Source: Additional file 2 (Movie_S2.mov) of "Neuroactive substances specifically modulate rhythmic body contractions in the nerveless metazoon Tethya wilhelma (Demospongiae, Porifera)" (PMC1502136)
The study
The authors add substances known to act on signalling in animals with nervous systems to the seawater around living Tethya wilhelma, a small marine sponge without nerves or muscles. They follow body size by time-lapse imaging, measuring the projected area of the body. Earlier work showed that undisturbed sponges of this species contract and re-expand regularly.

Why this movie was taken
It is one of the caffeine experiments (final concentration 515 µM). One intact sponge is seen from the side, attached to a substrate in an aerated seawater chamber at about 26°C. Images are greyscale flash photographs with no stain or fluorescent marker: the sponge is whitish on a black background. There is a single panel. The printed clock runs from 0 to 531 min; with 178 frames this is about 3 min per frame. Playback is about 2300-fold. Scale bar 5 mm. The caption says the application period is marked in the movie; its exact time, and whether washout is included, are not certain from the text.

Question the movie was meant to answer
Does the sponge's body size, shape or pattern of movement differ between the periods without and with caffeine, and if so, how?

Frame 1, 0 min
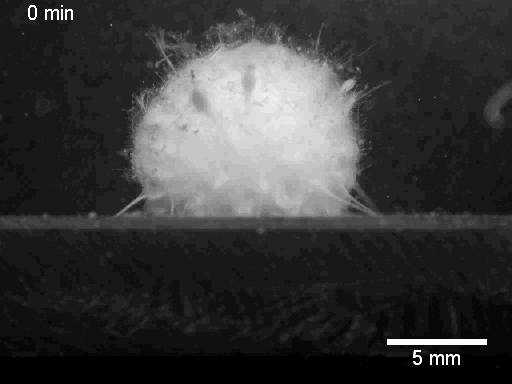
This intact *Tethya wilhelma* is a filter-feeding sponge built around water canals. In sponges, flagellated choanocytes pump water in through small surface pores, through chambers and canals, and out through an osculum. Flat pinacocytes cover the body and line the canals, while the mesohyl between them holds mobile cells, collagen and bundles of silica spicules. With no nerves or muscles, the animal still contracts rhythmically; other work names the canal-lining endopinacocytes as the main contractile cells, which close the canal spaces almost entirely and expel water (PMC4237394). Coordination probably depends on diffusing messengers and calcium signals.

Caffeine probes that signalling. In other animals it releases calcium from internal stores through ryanodine receptors, inhibits phosphodiesterases so that cAMP rises, and blocks adenosine receptors, so an effect here would not by itself identify the target.

The sponge now looks expanded or nearly so: its body is a broad, rounded dome about 11 mm wide and 9 mm high, with a taut outline. The more lateral of two darker ovals is blurred and has a faint tail, so it is probably a stalked, club-shaped body extension pointing partly toward us; buds of this species grow on such filaments (PMC2749020). The second oval may be similar, or an opening. Fine projections fringe the surface, and thin strands near the base reach the substrate, probably helping to anchor it. No application mark is visible, so this is presumably the untreated baseline, but one frame cannot show where the sponge is in its cycle.

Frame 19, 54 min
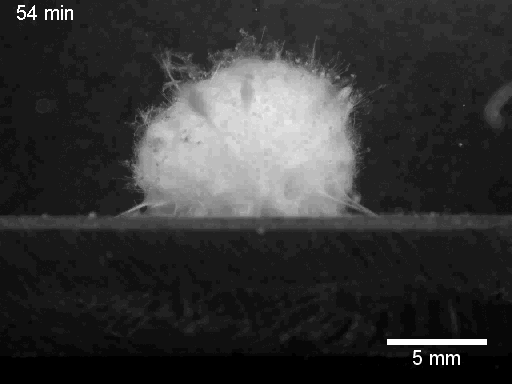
The sponge has begun to contract, probably as its pinacocytes shorten, narrow the canals and lacunae and drive water out. Its body keeps the same size through 48 min, starts to shrink by 51 min, and by 54 min the dome has dropped from almost 9 mm to about 8 mm and narrowed slightly, losing roughly a tenth of its projected area in 6 min. The surface projections ride inward with the body wall, and the basal strands lie flatter as the body lowers.

The contraction is uneven: one upper flank sinks first, its shoulder drawing in by nearly 1 mm while the opposite flank hardly moves. As this shoulder drops, the stalked extension in front of it is exposed against the water, which deepens the apparent notch. The extension had already changed from a short oval to a longer streak between about 24 and 30 min while body size held steady, so it probably swung on its stalk, and its outline does not report how full the canals are.

No application mark is visible, so this is probably the start of a spontaneous contraction rather than a caffeine response.

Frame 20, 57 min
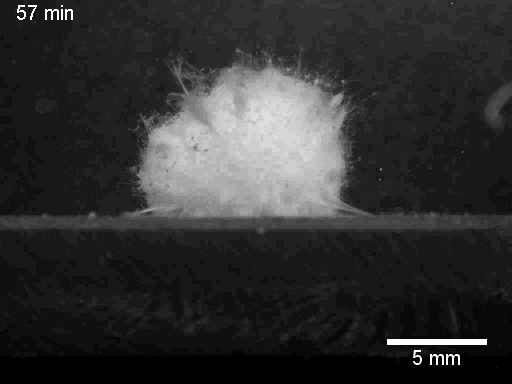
The sponge's contraction now involves the whole body. In 3 min the dome drops from about 8.0 to 7.5 mm and narrows from about 11.2 to 10.3 mm, a loss of roughly one-seventh of its projected area. Tissue cannot be lost that fast, so water is most likely leaving as pinacocytes shorten and squeeze the canals and lacunae, though no outflow is visible.

The flank opposite the notch draws in further than the notched flank, while the notch deepens into a step. Contraction is therefore widespread but still uneven. The crown and shoulder become angular, with small peaks where projections emerge, probably because stiff spicule bundles prop up the surface as softer tissue sinks between them. On the flank opposite the notch, the basal strands keep their outer attachment as the body withdraws, which supports an anchoring role.

Still no application mark appears, so a spontaneous contraction remains the likelier reading.

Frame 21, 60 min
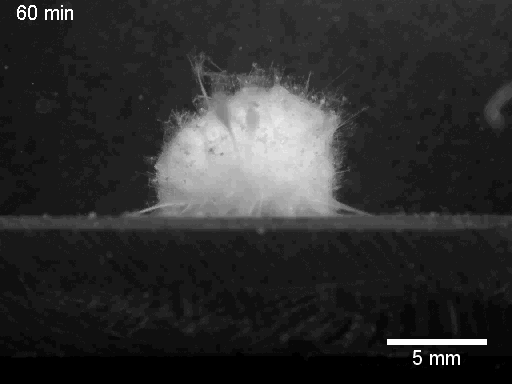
The sponge's contraction is accelerating: in 3 min the dome drops from about 7.5 to 6.5 mm and narrows from about 10.3 to 9.0 mm, losing roughly a fifth of its projected area, against one-seventh in the previous interval. More pinacocytes are probably shortening together, as a spreading signal would allow, and emptying the canals faster.

The notched flank now draws in about twice as far as the opposite one, reversing the earlier order, so different regions probably peak at different times. Its lobe swings toward the crown, smoothing the step, while the stalked extension above it turns more upright, its stalk showing as a narrow line on the facing surface. The extension seems carried by the skin at its base, so it may act as a pointer for local tilting. The second oval keeps its shape. Stiff surface projections stand out further from the sinking tissue. Strands on both sides keep their outer attachments as the flanks withdraw, strengthening the case for anchoring.

No application mark is visible, so this still looks spontaneous.

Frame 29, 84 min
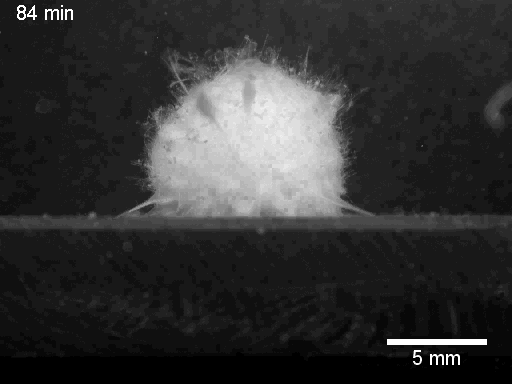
The sponge has passed its most contracted state and is refilling, which fits the reversible cycle of an untreated animal, as no application mark appears. It is smallest at about 66 min, when the opaque body is roughly 8 mm wide and its projected area is little more than half the resting value. It is widening by 72 min and reaches almost 10 mm wide and 8 mm high by 84 min, still short of its starting size. Widening is much slower than the earlier narrowing. In this species early re-expansion is attributed to elastic recoil of the matrix, and later filling to choanocyte pumping (PMC4237394); relaxing pinacocytes would permit both.

At the minimum, opaque tissue has withdrawn so far that the stalked extension stands clear above the notched shoulder, and translucent material stands above the crown. As the body swells again, the extension returns in front of the shoulder. It is therefore probably uncovered by the shrinking body, with no need for water to swell that tissue.

On the flank opposite the notch, another knobbed stalk juts out at 66, 69 and 72 min and is hidden by 75. It may be a bud or filament swung into profile by the contracted body wall, though a small companion animal is possible.

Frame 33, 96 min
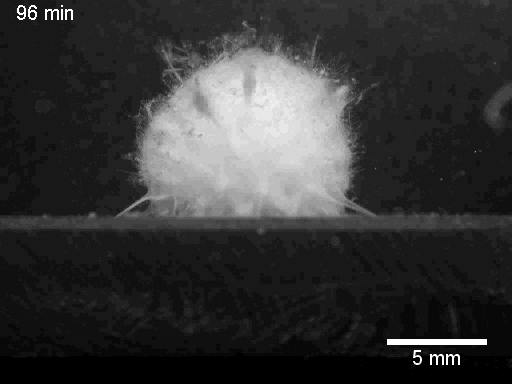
The sponge keeps refilling, most likely as its pinacocytes stay relaxed and choanocyte pumping restores water to the canals. Between 84 and 96 min the body widens from about 9.8 to 10.6 mm and rises from about 7.9 to 8.4 mm, gaining roughly 15% in projected area. That leaves it some 10% short of its initial size. Growth is gradual and involves both flanks and the crown, unlike the abrupt, uneven contraction. The flanks now overhang the base again, and the basal strands steepen with their outer ends fixed, so the body inflates around a stable footing. The pointed shoulder opposite the notch softens, as expected if swelling tissue fills in around the stiff skeleton.

The swelling shoulder rises behind the stalked extension, so the extension again lies wholly in front of opaque tissue and its tail fades. The body surface is thus returning to its resting tilt as well as its resting size. No application mark appears, so this remains presumably baseline recovery.

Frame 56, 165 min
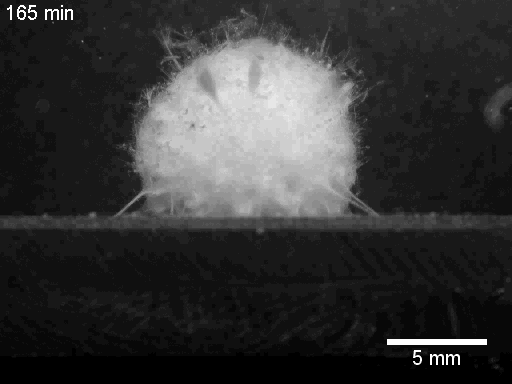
The sponge finishes refilling and then holds its expanded state, as expected if its pinacocytes stay relaxed while pumping keeps the canals full. Most of the remaining recovery comes by about 108 to 120 min, after which the body changes little. By 165 min it is about 11.1 mm wide and 8.9 mm high, roughly 10% more projected area than at 96 min and essentially its starting size. Shrinking took about 15 min, but refilling took 40 to 50 min, so expulsion is much faster than recovery.

The stalked extension still shifts while the whole body is steady: between 141 and 153 min its outline moves toward the crown and becomes wedge-shaped. Small dark spots on the surface nearby barely move, and the facing surface as a whole is almost motionless at rest. The extension is therefore probably bending or swaying by itself, rather than being tilted by contraction of the tissue under it.

No application mark is visible and no second contraction appears, so this is presumably the untreated resting phase.

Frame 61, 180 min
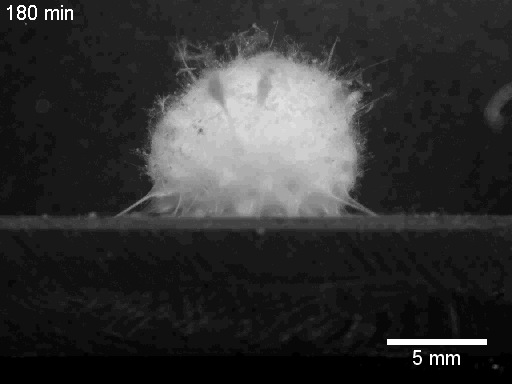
The sponge starts a second contraction, about two hours after the first, probably as its pinacocytes begin shortening together and squeeze water from the canals. Until 177 min the crown holds its height, while the flank beside the stalked extension creeps inward from about 171 to 174 min. By 180 min the dome has dropped from about 8.9 to 8.2 mm and narrowed from 11.1 to 10.5 mm, losing roughly an eighth of its projected area, mostly in the last 3 min.

The opposite flank does not draw in and even bulges out slightly, and the crown with both ovals shifts toward it, so shortening is strongest on the extension's side. The extension's stalk now shows as a faint line running toward the base, as expected if the surface that carries it is tilting. The first contraction also began on this shoulder, which may therefore tend to lead. The basal strand there lengthens and flattens, its outer end fixed.

No application mark is visible, so the event fits the spontaneous rhythm, giving a first interval against which to compare caffeine.

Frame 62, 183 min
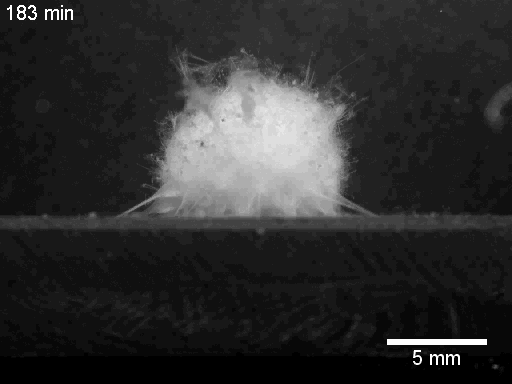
The sponge's second contraction becomes body-wide and reaches a speed similar to the fastest phase of the first, probably because a spreading signal now has most of its pinacocytes shortening together and expelling canal water. In 3 min the body narrows from about 10.5 to 9.1 mm and drops from 8.2 to 7.3 mm, losing roughly a fifth of its projected area. The flank that lagged now draws in about as far as the leading one at mid-height, and the crown swings back toward the leading side, consistent with a delayed response across the body.

Opaque tissue on the leading shoulder sinks away from behind the stalked extension, which now shows as a translucent lobe against the water; more translucent material stands at the crown. This repeats the first contraction, so the lobe marks how far the opaque body has withdrawn and need not mean that tissue is swelling. The second oval stays distinct.

No application mark is visible, so the contraction still appears spontaneous.

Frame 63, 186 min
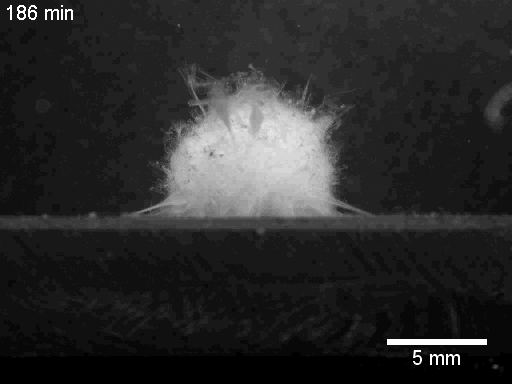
The sponge is still contracting strongly, but its flanks are closing more slowly, probably because the canals have less water left to expel and compacted tissue and skeleton resist further shortening. In 3 min the body narrows from about 9.1 to 8.2 mm, against 1.4 mm in the previous interval. The opaque crown keeps sinking, from about 7.3 to 6.5 mm, so projected area still falls by roughly a fifth. The body is now nearly as narrow as at its first minimum.

The opposite flank draws in more than the leading one, most clearly at shoulder height, continuing its delayed catch-up. The body swing this produces carries the stalked extension closer to the crown, where it stands more upright among projecting spicules. The second oval hardly changes.

On the leading side, the basal strand's visible outer end now lies closer to the body; its anchor may have slipped, or its tip lies too flat to see. No application mark is visible.

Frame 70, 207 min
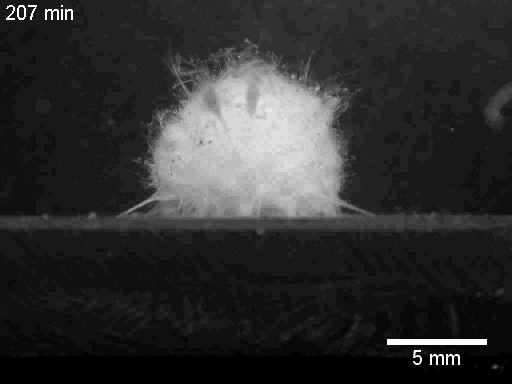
The sponge has reached the bottom of its second contraction and begun refilling, probably as its pinacocytes relax and collagen recoil, followed by choanocyte pumping, restores water to the canals. The body narrows only slightly more, to about 8.0 mm at 189 to 192 min, then is widening by 198 min; by 207 min it is about 9.5 mm wide and 7.3 mm high, still well short of its resting size. Contraction again took about 15 min, and early refilling resembles the first cycle, so the untreated rhythm looks reproducible.

At the minimum, the stalked extension and translucent crown material again stand clear of the opaque body, which later rises behind them. The lagging flank goes on drawing in after 186 min, when the leading one has nearly stopped, but from the minimum both flanks expand by similar amounts. Contraction is therefore staggered across the body, while relaxation looks more even.

On the leading side, the basal strand's visible end moves outward again, making a permanently slipped anchor less likely. No application mark is visible.

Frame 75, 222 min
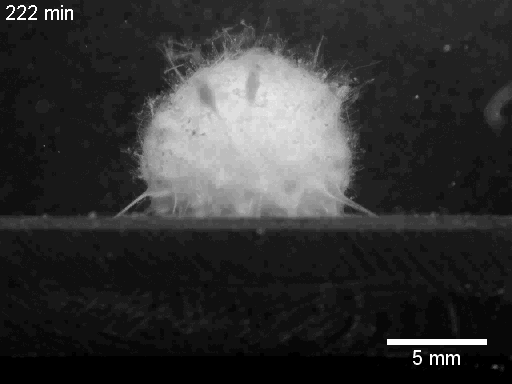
The sponge keeps refilling after its second contraction, probably as relaxed pinacocytes let choanocyte pumping reopen the canals. Between 207 and 222 min the body widens from about 9.5 to 10.4 mm and rises from roughly 7.4 to 8.4 mm, gaining roughly a fifth in projected area. It is now about as large as at 96 min, at a similar delay after its minimum, so recovery repeats closely across the two cycles. Widening slows towards the end, as expected if the stretching body wall increasingly resists refilling.

Both flanks move out by similar amounts at mid-height, while the leading shoulder, which had sunk furthest, fills out most. This rising tissue comes up behind the stalked extension, whose tail shortens and fades as the surface that carries it returns to its resting tilt. Near the base on the lagging side, a small round dark spot becomes distinct from about 213 to 216 min; it may be a reopening water space or a gap between tissue folds.

No application mark is visible.

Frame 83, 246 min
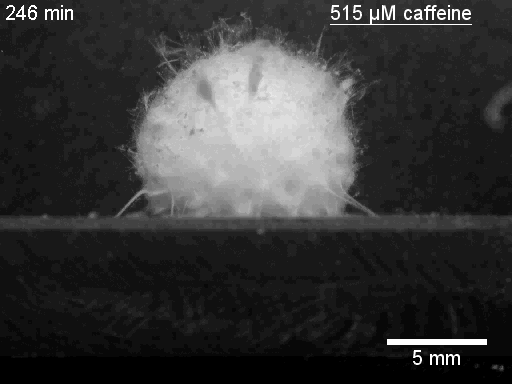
The sponge completes its second refilling just as caffeine arrives. From 222 to 237 min the body broadens and its crown rises, then it barely changes. By 246 min it is about 11.0 mm wide and 8.8 mm high, roughly a tenth more projected area than at 222 min and close to its resting size. Recovery again took 45 to 50 min, so the untreated cycle repeats well, probably with relaxed pinacocytes and pumping balanced against a stretched body wall.

The application mark is absent at 237 min and present at 240 min, so the sponge receives caffeine while expanded. Within those first 6 min it neither contracts abruptly nor swells. Caffeine crosses membranes easily in other cells, but mixing and entry into the canals may delay its action, so this does not rule out an effect.

The stalked extension and the second oval keep their positions, so the surface has not yet tilted. The first two contractions began about two hours apart, so a spontaneous third would be expected near 300 min; a clearly earlier one would suggest a caffeine response.

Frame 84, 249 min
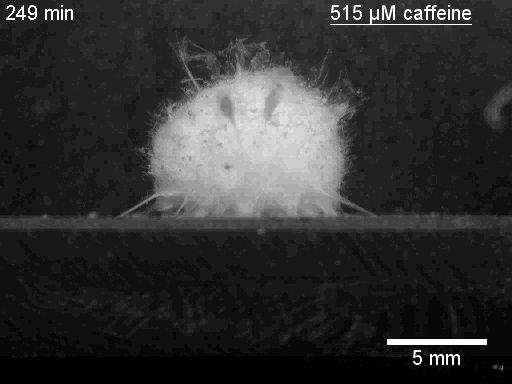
The sponge contracts again, 6 to 9 min after the caffeine mark appeared and about 70 min after its second contraction began, well before the roughly 300 min expected from the baseline rhythm. In 3 min its body narrows from about 11.0 to 9.7 mm and its crown drops from 8.8 to 7.4 mm, losing about a quarter of its projected area. This is slightly faster than the fastest baseline phases and comes without the gradual lead-in seen before the second contraction.

The contraction is not uniform: the leading shoulder draws in by more than 1 mm while the opposite shoulder bulges out slightly, and the upper body, with both ovals and the fringe, swings about 1 mm toward the lagging side. That is the same order as at 180 min, so pinacocytes on this side probably shorten first here too, and caffeine seems to set off the sponge's own contraction sequence early and quickly.

The timing favours a caffeine response, perhaps through calcium release or altered cAMP, though disturbance during addition or natural variation remains possible. The round basal spot disappears, consistent with a collapsing water space or closing fold. The basal strands keep their outer anchors.

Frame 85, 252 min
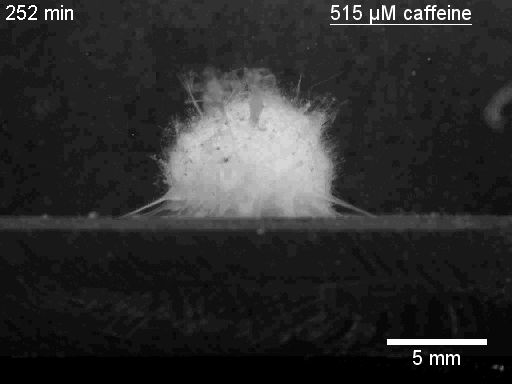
The sponge's caffeine-period contraction keeps its speed and is now faster than either baseline event. In 3 min the body narrows from about 9.7 to 8.3 mm and its opaque crown drops from about 7.4 to 6.4 mm, losing nearly a quarter of its projected area. It reaches this width within 6 min of its expanded state, against about 9 min in the second contraction.

The lagging shoulder now draws in at least as far as the leading one, and the upper body swings back toward the leading side. This repeats the catch-up seen at 183 to 186 min in a shorter time, so caffeine probably compresses the normal spread of contraction rather than making all regions act at once, though natural variation remains possible.

Opaque tissue sinks from behind the stalked extension, which again stands as a translucent lobe above the shoulder, and translucent material stands over the crown, as in the baseline contractions. Caffeine may therefore trigger the normal contractile machinery early rather than impose a new movement. The second oval now merges upward with the translucent crown, so it may be the near part of a structure that projects there. The basal strands still hold near their former outer ends.

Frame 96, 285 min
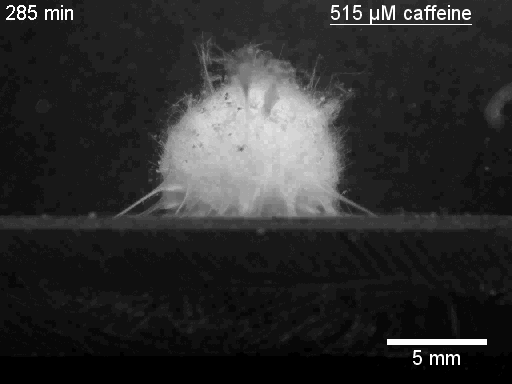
Under caffeine the sponge reaches a minimum close to its untreated ones, then refills much more slowly. It is smallest at about 255 min, roughly 8 mm wide, but is only about 9.1 mm wide at 285 min, whereas after each baseline minimum it regained about 10.5 mm in a similar time. Pinacocytes may be relaxing incompletely, perhaps because caffeine sustains or repeatedly renews their calcium signals; weaker choanocyte pumping could also slow refilling.

The upper body also sways instead of rising steadily. A dark spot on the facing surface shifts toward the lagging flank by 270 min, back by 276 to 279, and strongly away again at 285, more than 1 mm within 6 min. The stalked extension swings with it, which exaggerates the motion. At rest the same surface was almost motionless, so this is a new behaviour: different regions are probably shortening and relaxing out of step. The well-ordered onset has thus given way to regional activity, possibly small renewed contractions that offset refilling, though uneven relaxation alone could also tilt the body. The basal strands still reach the substrate on both sides.

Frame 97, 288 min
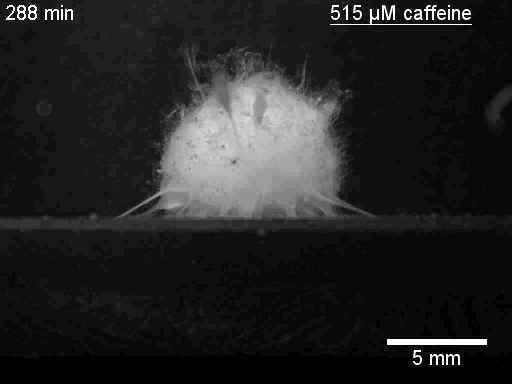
The sponge, still under caffeine, makes another regional movement instead of refilling. Its flanks hardly shift and the body stays about 9.1 mm wide, yet the upper tissue swings back toward the leading flank, reversing the 285 min lean. A distinct dark spot on the facing surface moves about 0.4 mm that way and 0.6 mm toward the base, so the tissue below it has shortened or the crown has tipped toward us; one view cannot separate these. Pinacocytes on this face are probably contracting while others relax, redistributing water without changing overall size much.

The stalked extension leans with the surface: its tip drops back against the shoulder and its stalk shows as a thin line toward the base. Translucent crown material also stands lower, as expected if the same tilt carries it. Such a reversal within 3 min favours active local contractions over slow, uneven relaxation, and may help explain the stalled recovery.

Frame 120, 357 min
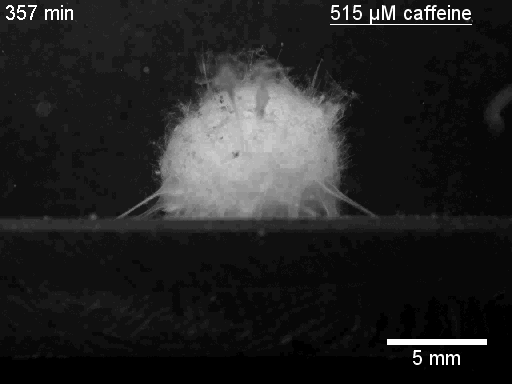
The sponge stays partly contracted under caffeine. About 100 min after its minimum, its body is still close to 9 mm wide, whereas each baseline refilling took 40 to 50 min. Caffeine therefore probably maintains some pinacocyte tension, though weakened choanocyte pumping could also prevent refilling.

Within this nearly constant width the body rocks repeatedly. The facing dark spot sinks toward the base at about 303, 315, 330 and 345 min and climbs back in between, moving roughly 1 to 1.5 mm each way. This makes a fairly regular cycle of about 15 min, far shorter than the two-hour interval between whole-body contractions. Each time the surface tips, the stalked extension swings: it stands above the shoulder when the spot is high and lies across the facing surface when the spot is lowest, as at 345. Slow, uneven relaxation alone would not repeat like this, so neighbouring regions are probably contracting and relaxing in alternation, perhaps shifting water between them. Local contractions are also reported in this species by others (PMC4237394).

No full expansion or new whole-body contraction appears, so the normal cycle seems interrupted while local contractility persists.

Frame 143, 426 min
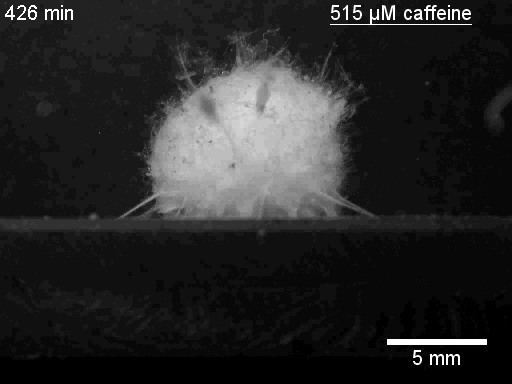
The sponge regains some volume while still in caffeine, but only after more rocking. It broadens modestly at about 363 to 378 min, narrows back to about 9 mm by 384 to 396, then widens to about 9.7 mm at 426. Its opaque crown rises to about 7.5 mm, yet the body remains well short of its untreated resting size. Pinacocytes are probably beginning to relax on balance, perhaps as they desensitise or caffeine falls, although no removal is marked.

The facing tissue keeps reversing direction: its dark spot is lowest at about 366, 387 and 411 min and climbs by about 1.4 to 1.9 mm after the first two. The cycle has lengthened to about 21 to 24 min, from about 15 min earlier, so the local rhythm is slowing as the body begins to refill. At 366 and 387 min the tilt is so strong that the stalked extension points almost at us and looks like a round spot on the facing surface; by 396 it stands clear above the body again. Alternating contraction of neighbouring regions probably drives this. Caffeine thus delays re-expansion rather than blocking it completely.

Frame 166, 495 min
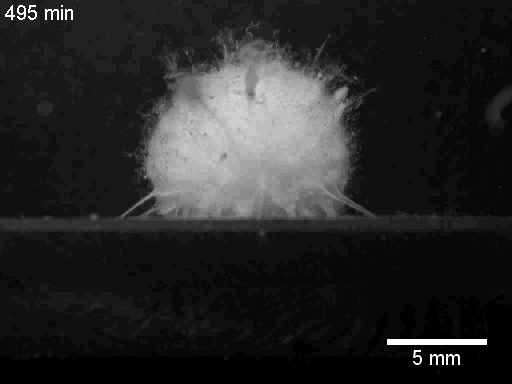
The sponge's partial recovery in caffeine is interrupted by a modest renewed contraction, so its pinacocytes had not settled into lasting relaxation. From about 429 to 444 min the body narrows from about 10 to 9 mm, its opaque crown sinks by roughly 0.8 mm, and it loses nearly a fifth of its projected area. The leading flank sinks most and the stalked extension tips out over it, as in the early phase of the baseline contractions, but those removed over 40% of the area. By 468 min the body has rewidened; a smaller dip follows near 474. The facing spot is lowest at about 444 and 477 min, so these partial contractions recur at about 33 min, slower again than the earlier rocking.

The caffeine mark is present at 489 min and gone at 492, so the application has ended; whether the water was exchanged is not shown. At 495 min the sponge is about 10.1 mm wide, its broadest since the early contraction but below resting size, apart from a brief similar width at 429. Swelling had resumed from about 477 min, before the mark disappeared, so washout cannot explain all of it.

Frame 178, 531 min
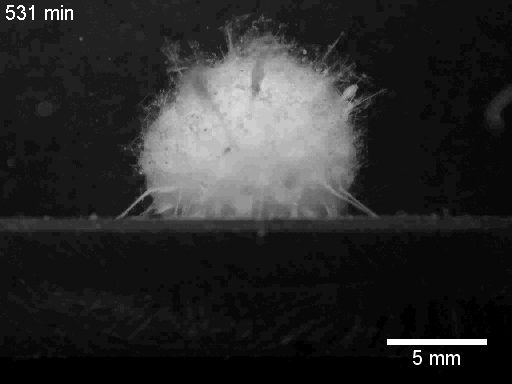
The sponge re-expands steadily after the caffeine mark has gone, probably as its pinacocytes relax more completely and choanocyte pumping refills the canals. Between 495 and 531 min both flanks move outward and the crown rises slightly. The body widens from about 10.1 to 10.8 mm, close to its untreated resting width, though the opaque crown stays lower than at rest and projected area is still about a tenth below its value just before caffeine. Growth slows over the last 15 min. A round dark spot near the base on the lagging side reappears from about 501 min. It was lost in the caffeine-period contraction, so it is probably a water space that reopens with refilling.

The rocking has stopped: the facing dark spot drifts up by only about 0.3 mm without reversals, and the surface is almost as still as in the untreated resting phase. The stalked extension settles back as rising tissue fills in behind it. This fits fading caffeine action, although desensitisation remains possible.

Overall, caffeine was followed by an early, fast contraction, then hours of incomplete expansion and local movement. No full rhythmic contraction has returned by the end, and one animal cannot identify the molecular target.

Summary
*Tethya* changes size without nerves or muscles. Its pinacocytes probably shorten to squeeze water from the canals, then relax while collagen recoil and choanocyte pumping refill them. Spicule bundles prop up the sinking surface, and basal strands hold the substrate. A stalked, club-shaped extension, probably a bud or filament, projects from the facing side and swings as the surface tilts.

Before caffeine, the sponge contracted twice, visibly from about 51 and 174 to 180 min. Each time it shrank from about 11 to 8 mm wide in roughly 15 min, reached its minimum near 66 and 189 min, and refilled in 40 to 50 min.

The caffeine mark appeared at 240 min, with the sponge expanded. A third contraction was under way by 249 min and reached about 8 mm by 255. The body then stayed near 9 mm for over two hours while it rocked back and forth. It widened from about 402 min, lost nearly a fifth of its projected area between 429 and 444, and recovered again. The mark was gone at 492 min, and by 531 min the sponge was about 10.8 mm wide.

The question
Largely answered for this sponge: size, shape and movement all differ during caffeine. A fast contraction began 6 to 9 min after the mark and about 70 min after the previous one, against about two hours between the untreated onsets. Minimum size was similar, but re-expansion stalled: at 285 min, 30 min after its minimum, the sponge was 9.1 mm wide, against 10.6 mm at 96 min, 30 min after its first. Untreated, its facing surface was almost motionless at rest; in caffeine it rocked by 1 mm or more at nearly constant width. The rocking cycle lengthened from about 15 min (303 to 345 min) to 21 to 24 min (366 to 411) and about 33 min (444 to 477), and stopped after the mark was gone. Recovery started before the mark vanished. A second caffeine-treated sponge in the same study also contracted within about 6 min of its mark and then re-expanded incompletely. With no sham addition, causation remains likely rather than proven, and the molecular target is open.

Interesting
1. The same shoulder drew in first in both spontaneous contractions (54, 180 min) and in the caffeine contraction (249 min), and the opposite side then caught up (252 min). Caffeine may therefore start the sponge's own contraction sequence early and speed it up, rather than make all cells act at once. This region may be a pacemaker, or simply softer. Confidence is moderate for the order, low for the cause. Track surface displacement over many cycles from several views, and apply caffeine locally.

2. The rocking in caffeine is a fast local rhythm that slows as the body recovers. Whole-body contraction and local contraction may have separate timers, or caffeine may break one coordinated wave into smaller ones. In another sponge, contraction depends on calcium from internal stores (PMC9287330), which caffeine could release. The movement is clear; its mechanism is uncertain. Combine two-view imaging with calcium dyes and canal tracers, and compare ryanodine-receptor, phosphodiesterase and adenosine-receptor drugs.

3. The lateral dark oval, its tail and the translucent shoulder lobe are one stalked extension: it looks dark in front of the body, stands pale above it in profile, and becomes a round spot when it points at us (366, 387 min). It also shifted while the body was at rest (24 to 30, 141 to 153 min), so it may bend by itself. Confidence is high that it is an extension, low whether it is a bud or a filament. The second oval remains unidentified. Follow it for two days for bud release, and section it.

